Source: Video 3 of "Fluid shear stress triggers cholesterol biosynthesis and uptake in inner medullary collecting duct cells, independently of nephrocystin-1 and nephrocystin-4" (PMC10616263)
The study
The authors use mouse inner medullary collecting duct cells (mIMCD3) in microfluidic chambers to test whether the nephronophthisis proteins NPHP1 and NPHP4 take part in sensing fluid flow. They compare control cells with CRISPR-Cas9 lines with reduced Nphp1 (KD_N1) or Nphp4 (KD_N4).

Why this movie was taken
It belongs to a set recording calcium at the onset of flow. The file has no genotype label; from the file order (control, KD_N1, KD_N4) it is probably KD_N4, but this is not certain. Cells were transiently transfected with the cytosolic calcium sensor R-GECO, shown in pseudo-colour: dark blue is low calcium, green intermediate, white high. Expression varies between cells, so brightness should not be compared from cell to cell. Single field, 40x objective. The printed clock runs from 0 to 135 s over 451 frames (about 0.3 s per frame). A shear stress of 1 dyn/cm² is stated to start after about 60 s; a "+ Shear" label marks flow. No scale bar is visible in the frames supplied.

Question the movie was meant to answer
Does cytosolic calcium change when flow is applied, in which cells, and with what timing?

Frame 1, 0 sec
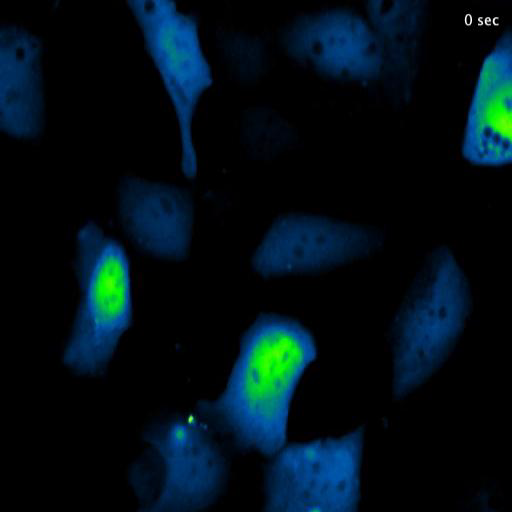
These mIMCD3 cells come from the inner medullary collecting duct, an epithelium that lives under moving urine. In such cells, flow is thought to load the apical membrane, the primary cilium and the junctions. Calcium can then enter through mechanosensitive channels, be amplified by release from the endoplasmic reticulum, and spread to neighbours through gap junctions or released ATP. NPHP1 and NPHP4 are known from other work to act at the ciliary transition zone and at cell contacts, so losing one could weaken this response; this field is probably the Nphp4 knockdown. R-GECO brightens when it binds calcium, but it reports only from transfected cells, and the dark gaps between them probably hold unlabelled neighbours. Cilia are not labelled.

Before flow, most reporting cells give a low, even cytosolic signal, consistent with resting calcium kept low by pumps. Three cells are much brighter over an oval central region, probably the nucleus, where the sensor can enter and the cell is thickest; small dark spots there are probably nucleoli that exclude it. The round holes clustered in the cell beside the field's edge are more likely vacuoles. High expression could explain these bright cells as well as raised calcium, so each cell must serve as its own baseline.

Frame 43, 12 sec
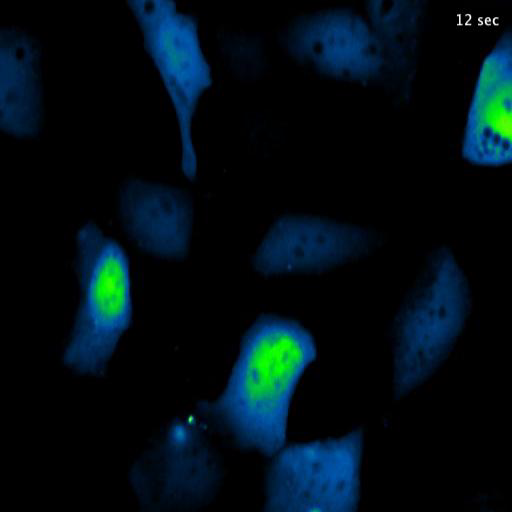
Two cells change their calcium about 50 s before flow is due, so this epithelium is already spontaneously active. The cell cut off by the field's left edge brightens evenly to a peak near 4 s, then falls back by 10–12 s to slightly below its starting level. The cell beside the small bright specks only declines, losing much of its cytosolic signal; it was probably recovering from a rise that began before recording, so its signal at 0 s was not a resting baseline, as I had implied. Pumps such as SERCA and PMCA probably clear this calcium; its source, stores or entry, cannot be told from these frames. The specks persist as the cytosol dims, so they are more likely trapped or aggregated sensor than free calcium.

The bright-centred cells hold nearly steady, favouring high expression over a passing transient. Slight dimming elsewhere could be bleaching, which cannot explain the rise or such a selective fall. The two active cells lie far apart and no wave links them. Any later flow response must exceed this background.

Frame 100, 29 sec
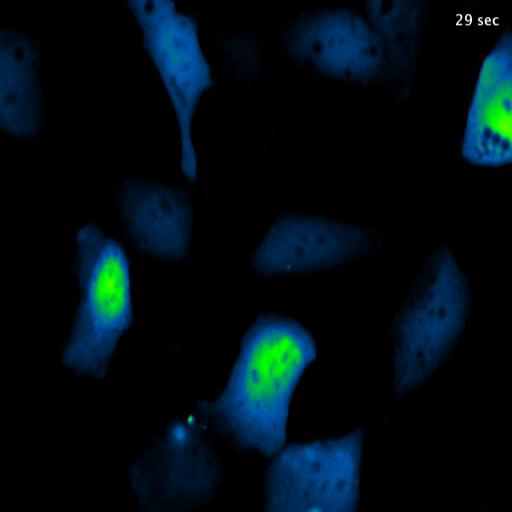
The epithelium is quiet from 12 to 29 s: no reporting cell produces a new calcium transient in the sampled frames, so leak and clearance of cytosolic calcium appear balanced. The cell at the left edge that spiked earlier stays low and does not fire again, so its rise was not part of a rapid oscillation, although a slower rhythm remains possible. The cell beside the bright specks also stays dim, which supports the idea that its earlier fall was recovery toward rest.

The bright-centred cells keep the same nuclear-to-cytosolic pattern, further evidence that sensor amount and cell thickness set their brightness. Several cells, including the elongated one and the one at the right with scattered dark holes, fade slightly and gradually. A shared slow drift like this is more probably R-GECO bleaching than a coordinated calcium fall. This stretch is therefore a usable pre-flow baseline, with spontaneous events infrequent among these few cells.

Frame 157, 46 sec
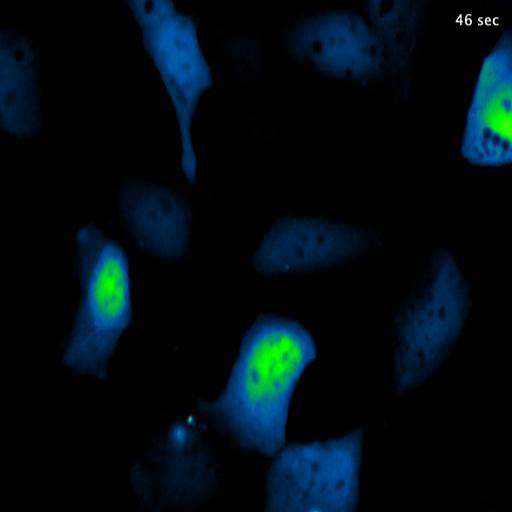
The smaller bright-centred cell goes through a slow, weak calcium rise well before flow. Relative to the other cells its signal climbs to a peak near 34 s, about a seventh above its level at 12 s, and is back by 46 s. The dim cell touching it appears to follow nearly the same course, though its weak signal is harder to measure. Two adjoining cells changing together are unlikely to be bleaching, which only dims, and the cells elsewhere keep fading evenly, so illumination and focus are also poor explanations. A small release from stores or a slow entry, shared through a gap junction or a local messenger such as ATP, is a guess that fits; the frames cannot show which.

The larger bright-centred cell begins to hold against the general fade at about 43 s. The left-edge cell and the cell beside the specks stay low, so their earlier activity does not repeat and any rhythm there must be slower than about 35 s. The epithelium is therefore not fully at rest before flow: slow, local rises also occur without shear.

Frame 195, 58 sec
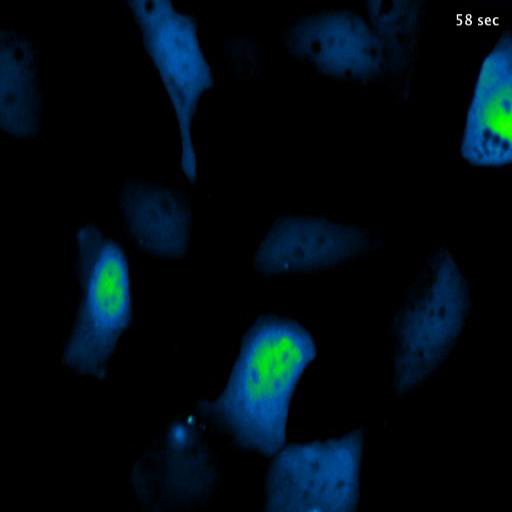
The smaller bright-centred cell and its dim neighbour finish settling from their slow rise, while the larger bright-centred cell shows a smaller one of its own. Relative to the other cells, the larger cell sits about 6–7% higher from about 45 to 50 s and then falls back by 57 s. The cells therefore peak at different times, the smaller pair near 34 s and the larger near 45–50 s. That fits separate calcium changes in each better than bleaching or focus drift, which would act on all cells together. The size is small, so this is probable rather than certain.

The remaining cells fade slowly and evenly, as expected from bleaching of R-GECO, and none fires a sharp transient. There is no "+ Shear" label yet. The cells' baselines differ at this point: the bright-centred cells are coming down from slow rises, whereas the left-edge cell, the spindle-shaped cell, the vacuolated cell and the cell beside the specks are level apart from bleaching. A response to flow will be clearest in the second group.

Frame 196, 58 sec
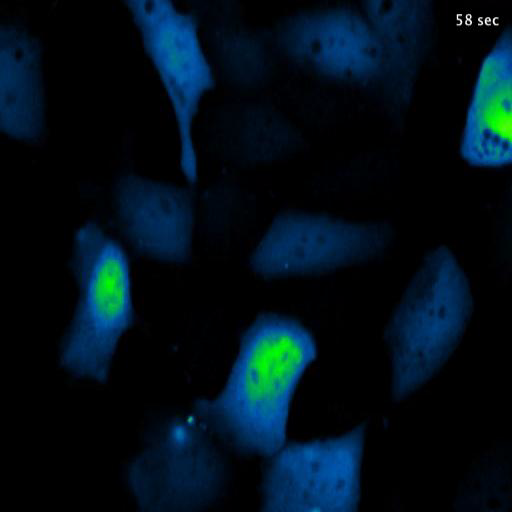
The cells have not raised their calcium here, although all of them look brighter from one frame to the next, about 2 s before the "+ Shear" label. Dim and bright cells gain the same absolute amount, and the contrast between nucleus, cytosol and dark holes inside each cell is unchanged. R-GECO binding more calcium would scale each cell's own signal, so a strongly expressing cell would gain far more than a weak one. A focus shift would alter the sharpness of the holes. An even layer of extra light, or a change of camera offset, is therefore the reading that fits; a similar added layer appears around the start of flow in the study's other two movies.

Faint cells now show in some of the gaps because this layer lifts them above the dark limit of the display. They must have been expressing a little R-GECO all along, so not every gap held an unlabelled neighbour. From here on a cell's calcium has to be judged from contrast within the cell, not from its overall brightness.

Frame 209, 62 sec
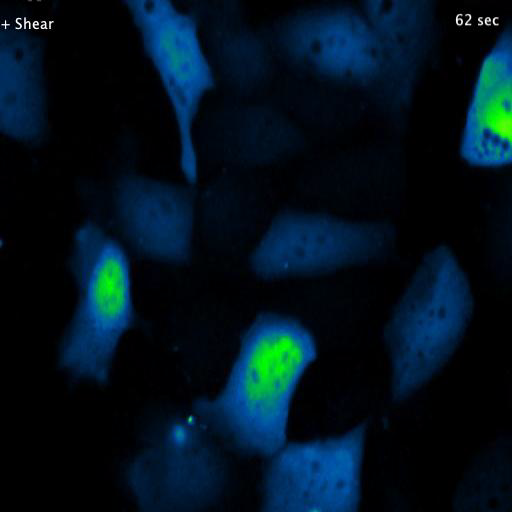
Flow is marked as on from 60 s, but no reporting cell has raised its calcium by 62 s. Within each cell the contrast between nucleus, cytosol and dark holes stays the same to within a few percent, so if shear is opening channels, the entry is still too small, or too quickly buffered and pumped away, for R-GECO to show. The left-edge cell that spiked at the start and the cell beside the specks are both quiet. Two seconds is early: in renal epithelia, ATP release and emptying of stores can follow the mechanical stimulus with a lag.

The even layer of extra light that appeared before the label remains and grows slightly. It also explains why cell margins look wider and fainter cells are visible, so there is no need to suppose that pressure in the chamber moved the focal plane or that calcium entry is being sustained in all cells at once.

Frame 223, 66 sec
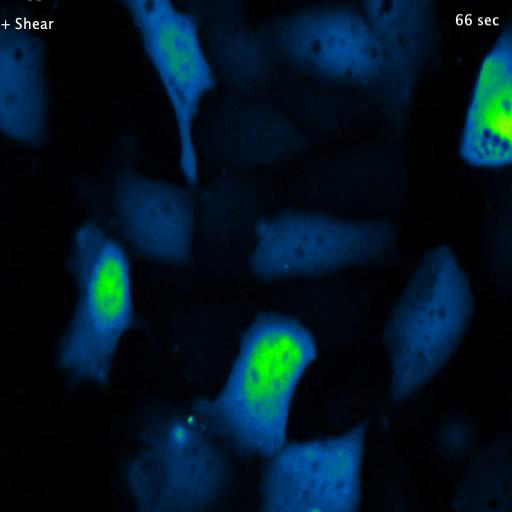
The cell beside the bright specks is the first to respond, about 4 s after flow is marked. Its cytosol starts to brighten near 64 s and its own signal is some 40% higher by 66 s, while its neighbours hardly change. This is one of the two cells that were active at the start of the recording. A particle carried by the flow crosses it near 65 s, but the brightness stays and grows after the particle has gone, so the particle is not the cause. The rise is more likely calcium entering, or being released from stores, than a focus change, because the other cells keep their texture.

Fluid is moving over the epithelium: bright particles, probably debris, travel from the left-edge cell's side toward the vacuolated cell's side. The left-edge cell is only just beginning to rise at 66 s. The patchy cell below the larger bright-centred cell brightens little more than the field as a whole, so an early response there is not established, and the bright-centred cells show no clear response.

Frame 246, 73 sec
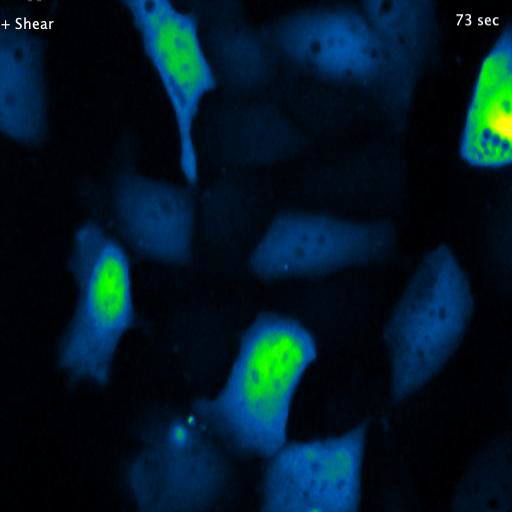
Several cells now raise their calcium one after another, about 8–12 s after flow is marked. The cell beside the specks peaks near 68 s, about 50% up, and has lost most of that rise by 73 s. The left-edge cell peaks at about 68 s, nearly 40% up, then falls over a few seconds; its rise is smaller than its spontaneous spike at the start. The spindle-shaped cell peaks near 71 s, over 40% up, and the vacuolated cell near 71–72 s, about a quarter up, after which it stays high. A weakly expressing cell beside the spindle-shaped one brightens over its centre from about 70 s and peaks near 72 s.

The staggered timing and the restriction to particular cells make focus or illumination an unlikely cause. In proximal tubule cells, a flow-induced spike needs the cilium, outside calcium and store release (PMC5641940), and in collecting ducts flow-induced signals depend largely on released ATP (PMC3797415); which applies here is not visible. The weak neighbour rises one to two seconds after the spindle-shaped cell, so a short local spread is possible, but no wave crosses the field: cells at opposite edges peak within about 3 s of each other, too close for slow travel from cell to cell.

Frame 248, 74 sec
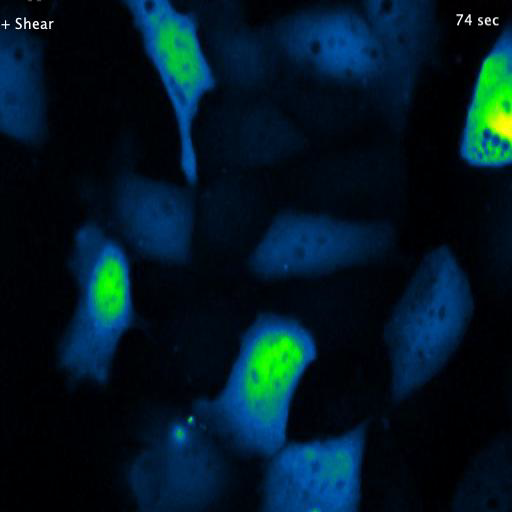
The epithelium's calcium barely changes in this half-second, about 14 s into flow. The vacuolated cell stays near its plateau, with the strongest signal near its presumed nucleus, so supply and clearance are probably close to balance there. The spindle-shaped cell is just past its peak and declining slowly, and its weakly expressing neighbour is also beginning to come down. The left-edge cell and the cell beside the specks have already lost most of their rises. The cells are thus at different phases of separate transients, not sharing one rise and fall.

A faint haze brightens much of the field for a single frame and is gone in the next. Pumps and the unbinding of calcium from R-GECO could not clear a real rise that fast in so many cells, so this is light from something passing above the layer. An interval this short adds nothing on spread between cells.

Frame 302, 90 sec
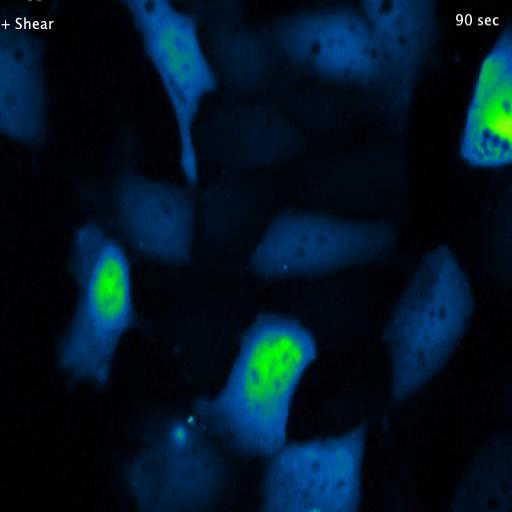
The first responders recover while flow continues, and further cells take their turn. The spindle-shaped cell has lost half its rise by about 75 s and the vacuolated cell by about 79 s; both are close to their pre-flow signal by 90 s. Pumps such as SERCA and PMCA probably outpace a waning supply, so steady shear does not hold calcium up.

The cell at the top centre with dark holes, beyond the spindle-shaped cell's weak neighbour, rises slowly from about 73 s, peaks near 81 s more than a third up, and is back by 90 s. The cell beside the specks produces a second rise, peaking near 79–80 s. The patchy cell peaks near 78 s, but only about 10% above a slow brightening shared by most cells. That shared change also carries the bright-centred cells to a maximum near 81 s, the smaller one slightly beyond the rest. It comes with extra diffuse light, and the bright specks stop fading during it, so an optical part is likely and a weak calcium rise in all cells cannot be separated from it. The order spindle-shaped cell, weak neighbour, top-centre cell would fit a slow relay, but one sequence is not proof.

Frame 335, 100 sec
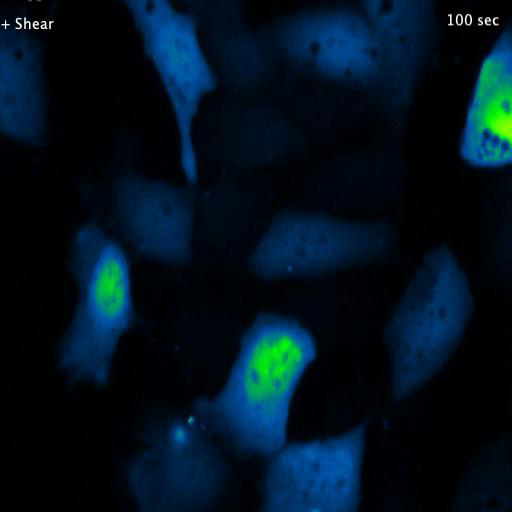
Two cells fire again under unchanged flow. The top-centre cell, which had returned by 90 s, rises a second time to a smaller peak near 97 s and is falling by 100 s, about 16 s after its first. The cell beside the specks makes a third rise near 96 s. Repeated rises of this kind suggest cycles of store release and refilling, perhaps renewed by ATP; in living collecting ducts some cells show calcium oscillations that a P2-receptor blocker stops (PMC3797415). What drives them here is not visible.

The vacuolated cell regains a little signal, about a tenth against the general fade, toward 100 s, so its recovery is interrupted by a weak second rise. The left-edge cell shows a similarly weak bump near 94 s. The spindle-shaped cell is at rest: the stronger signal over its presumed nucleus was there before flow too and reflects sensor amount or cell thickness. The bright-centred cells dim with the rest as the shared brightening subsides and bleaching continues. The response to flow is therefore a set of separate, partly repeating transients, not one lasting rise.

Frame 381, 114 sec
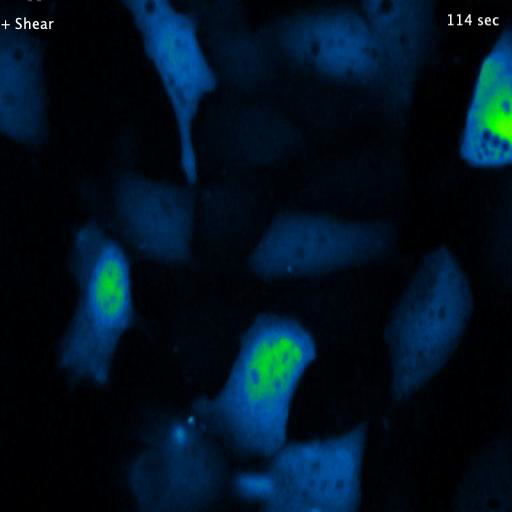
Most of the epithelium settles toward rest as flow continues, but the cell beside the specks gives one more small rise, near 105 s. With the earlier ones near 68, 79–80 and 96 s, this makes four rises under shear at intervals of about 9–16 s, each later one weaker in raw signal. Declining peaks could mean that its stores refill less fully or that its receptors are desensitising; bleaching of the sensor lowers them too.

The vacuolated cell's weak second rise tops out near 101–103 s and then subsides. Its strong signal over the presumed nucleus was present before flow, so it reflects high sensor content more than calcium held up. The top-centre cell finishes its second recovery. The spindle-shaped cell stays at rest until about 113 s, when its centre begins to brighten by a few percent, too little yet to call a response. Both bright-centred cells fade with the others, as bleaching would produce. The glow near the smaller one at 107 s and the streak beside the patchy cell at 114 s are particles in the flow.

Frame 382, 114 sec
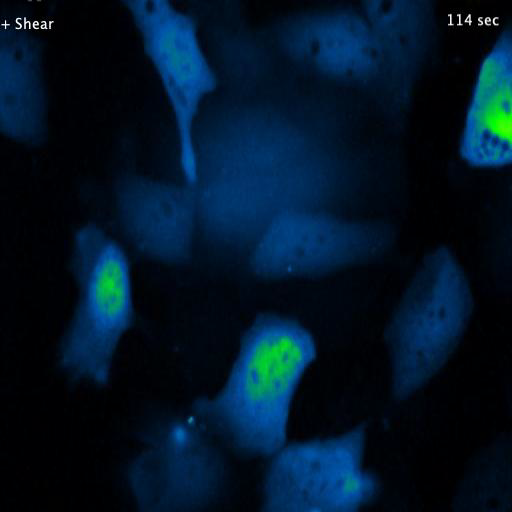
No reporting cell produces a convincing new calcium transient across this fraction of a second, about 53 s into flow. The broad glow that appears between the spindle-shaped and elongated cells is more probably a bright, out-of-focus particle carried above the epithelium. It arises almost at once, has a soft edge and extends beyond the faint cell beneath it, whereas the earlier responders took several seconds to rise and filled their own outlines. A calcium rise in those weakly expressing cells is not excluded; it would need to persist and take on their shapes.

The patchy cell is not firing locally either: the streak beside it has disappeared and a bright spot now overlaps its opposite margin, consistent with one particle crossing a cell's width with the flow.

The vacuolated cell does not change and stays close to its resting level, and the brightening over the spindle-shaped cell's nucleus is still only a few percent, too little to show a second response.

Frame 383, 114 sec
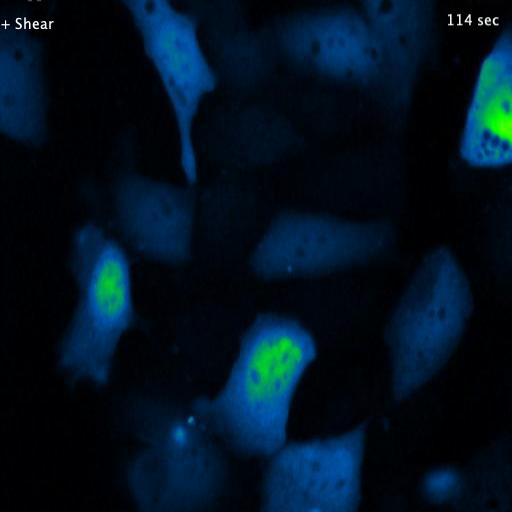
The epithelium's calcium does not change here, and the weakly expressing cells under the broad glow were not firing. The glow vanishes within a fraction of a second, leaving a faint cell with its own dim outline. Pumps would have to clear the calcium and R-GECO release it almost at once, whereas the spindle-shaped and vacuolated cells took many seconds to recover. This makes the out-of-focus particle suggested earlier much the stronger reading, and the elongated cell's slight dimming is probably the loss of its overlying haze.

The bright spot at the patchy cell's margin has also gone, and a similar, blurrier blob now lies farther along in the flow direction, probably the same particle carried onward. The patchy cell is left with an even, low signal, so no local calcium release is needed to explain the spot.

The vacuolated cell stays near rest. The spindle-shaped cell's centre remains very slightly brighter than it was a few seconds earlier, but a single frame cannot show whether this is a new rise. About 53 s into shear, no cell is at the peak of a transient.

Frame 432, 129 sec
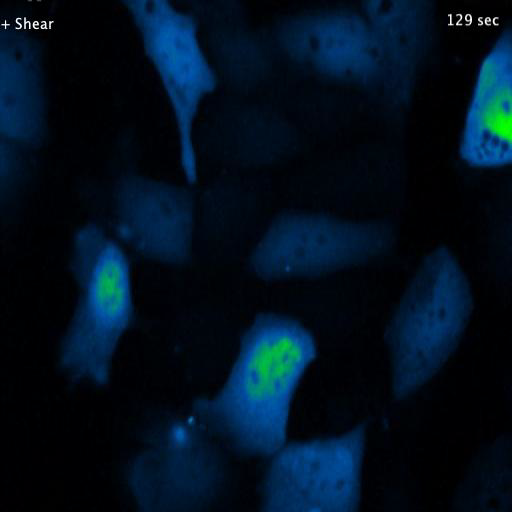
The spindle-shaped cell raises its calcium a second time under steady flow. The signal over its presumed nucleus and through its body climbs to a peak near 117 s, about a tenth up, falls back by about 120–122 s, and is followed by a barely visible shoulder near 124 s. The brightening fills the cell's own outline and lasts several seconds, so a passing particle is not the cause. It comes about 46 s after the first rise and is only about a quarter its size; a partly refilled store or desensitised receptors would produce that, though neither is visible. Together with the repeats in the top-centre cell and the cell beside the specks, it shows that cells can fire more than once during constant shear.

The vacuolated cell is near its resting level and fades slowly with the others, its strong nuclear signal reflecting sensor content. The cell beside the specks gives no further clear rise; the spot next to it flares briefly near 125 s without its cytosol following. Both bright-centred cells keep fading, as bleaching would produce. The soft glows near the left-edge cell and between cells are drifting particles.

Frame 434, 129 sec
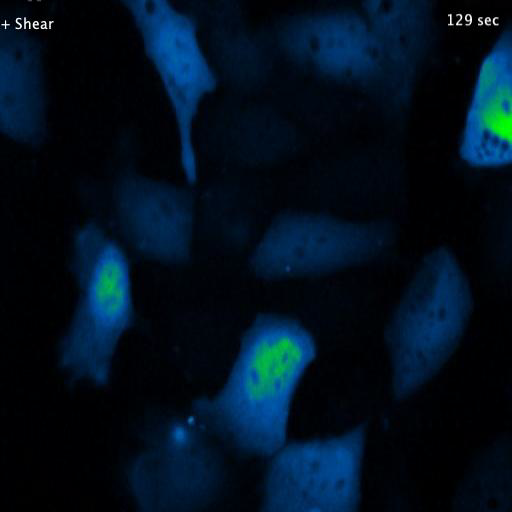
The epithelium's calcium does not change over this half-second or so, about 68 s into shear. The vacuolated and spindle-shaped cells stay near rest, and the bright-centred cells hold their nuclear pattern.

The weakly expressing cells between the spindle-shaped and elongated cells are again covered by a broad glow in a single frame, then return to their own faint outlines. As near 114 s, that is too brief and too poorly matched to cell shape to be a calcium transient. The glow is stretched along the flow and level with the one just leaving the left-edge cell's side, so it is probably the same particle carried across the field. A smaller blur beside the dim cell next to the smaller bright-centred one also disappears, and a faint one lies farther downstream at the end. If these are one particle, it moves more slowly and is probably nearer the cells, where laminar flow is slower. Shear is thus still acting without visibly recruiting new responders.

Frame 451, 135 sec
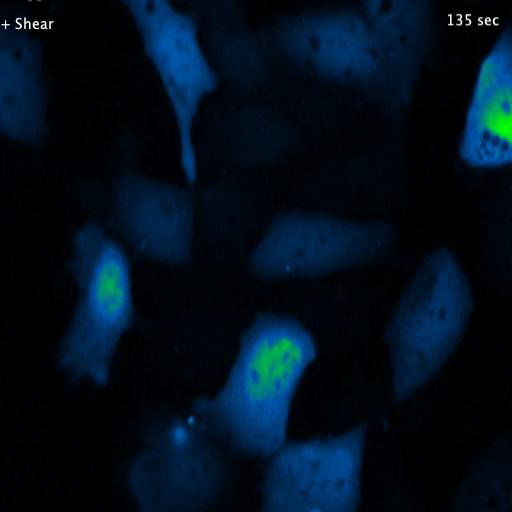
The epithelium ends the recording close to rest, with no reporting cell starting a calcium transient between 129 and 135 s, about 74 s into shear. The spindle-shaped cell is level after its two rises. The vacuolated cell's strong nuclear signal is no higher than before flow, so its recovery is complete within what bleaching allows one to judge. The bright-centred cells fade slightly with the rest.

Across the movie, flow is followed by staggered calcium rises: first in the cell beside the specks and the left-edge cell, then in the spindle-shaped and vacuolated cells and a weak neighbour, and last in the top-centre cell, with delays to peak of about 8–21 s. Three of these cells fire again while shear is constant. The patchy and bright-centred cells change too little, against the shared brightening, to be counted. Two of the responders were also active at the start, and the smaller bright-centred cell rose slowly near 34 s, so spontaneous activity contributes. The clustering of rises soon after onset still favours an effect of flow. Whether the scatter in timing and size reflects reduced Nphp4, if that is the genotype, requires matched control fields.

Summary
Collecting duct cells keep cytosolic calcium low by matching leak and entry with pumping. Here, before flow, the left-edge cell spiked near 4 s, the cell beside the bright specks came down from an earlier rise, and the smaller bright-centred cell, probably with its dim neighbour, rose slowly to a peak near 34 s. The sudden brightening at 58 s was an even layer of added light, equal in dim and bright cells, and not calcium. After flow was marked at 60 s, cells rose in turn: the cell beside the specks from 64 s and the left-edge cell, both peaking near 68 s; the spindle-shaped and vacuolated cells near 71–72 s; a weak neighbour of the spindle-shaped cell near 72 s; and the top-centre cell near 81 s. All largely recovered within about 5–20 s of their peaks. The cell beside the specks repeated three more times, the top-centre cell again near 97 s and the spindle-shaped cell weakly near 117 s. By 135 s the field is near rest. The late fading fits bleaching.

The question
Largely yes. Cytosolic calcium rises after flow in at least six of the dozen or so visible cells, by about a quarter to a half, with peaks about 8–21 s after the label. Comparing 62, 68, 71, 81 and 90 s shows the sequence. The patchy cell and the bright-centred cells brighten only about as much as the whole field does near 80 s; part of that shared change is probably optical, so a weak response in all cells is neither shown nor excluded. The movie does not prove that shear caused each rise, because some cells were active without it, but six cells rising within about 20 s of onset is more than was seen in any similar stretch before. In the first file of the set, probably the control, all the measured cells rise together from about 28 s after the label, although stray light rises with them. The second shows only a few small, brief rises. With one field each and genotype taken from file order, these differences cannot be assigned to Nphp4; matched fields are needed.

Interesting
First, the two cells active at the start were also the first to respond to flow. Cells with well-filled stores or more purinergic receptors could be primed for both; with two cells my confidence is low. Recording longer before flow and asking whether spontaneous activity predicts latency would test it.

Second, the cell beside the specks rises near 68, 79–80, 96 and 105 s under constant shear. In living collecting ducts, some cells show calcium oscillations that a P2-receptor blocker stops (PMC3797415), so ATP released by flow could drive this. I am fairly sure of the repeats, not of the cause. Apyrase or suramin during flow, and SERCA inhibition, would separate ATP drive from store cycling.

Third, the spindle-shaped cell, its weak neighbour and the top-centre cell rise in that order, which could be a short relay between neighbours. NPHP proteins also act at cell contacts, so this would matter, but one sequence may be chance. A gap-junction blocker, or more fields with uniform sensor expression, would test it.

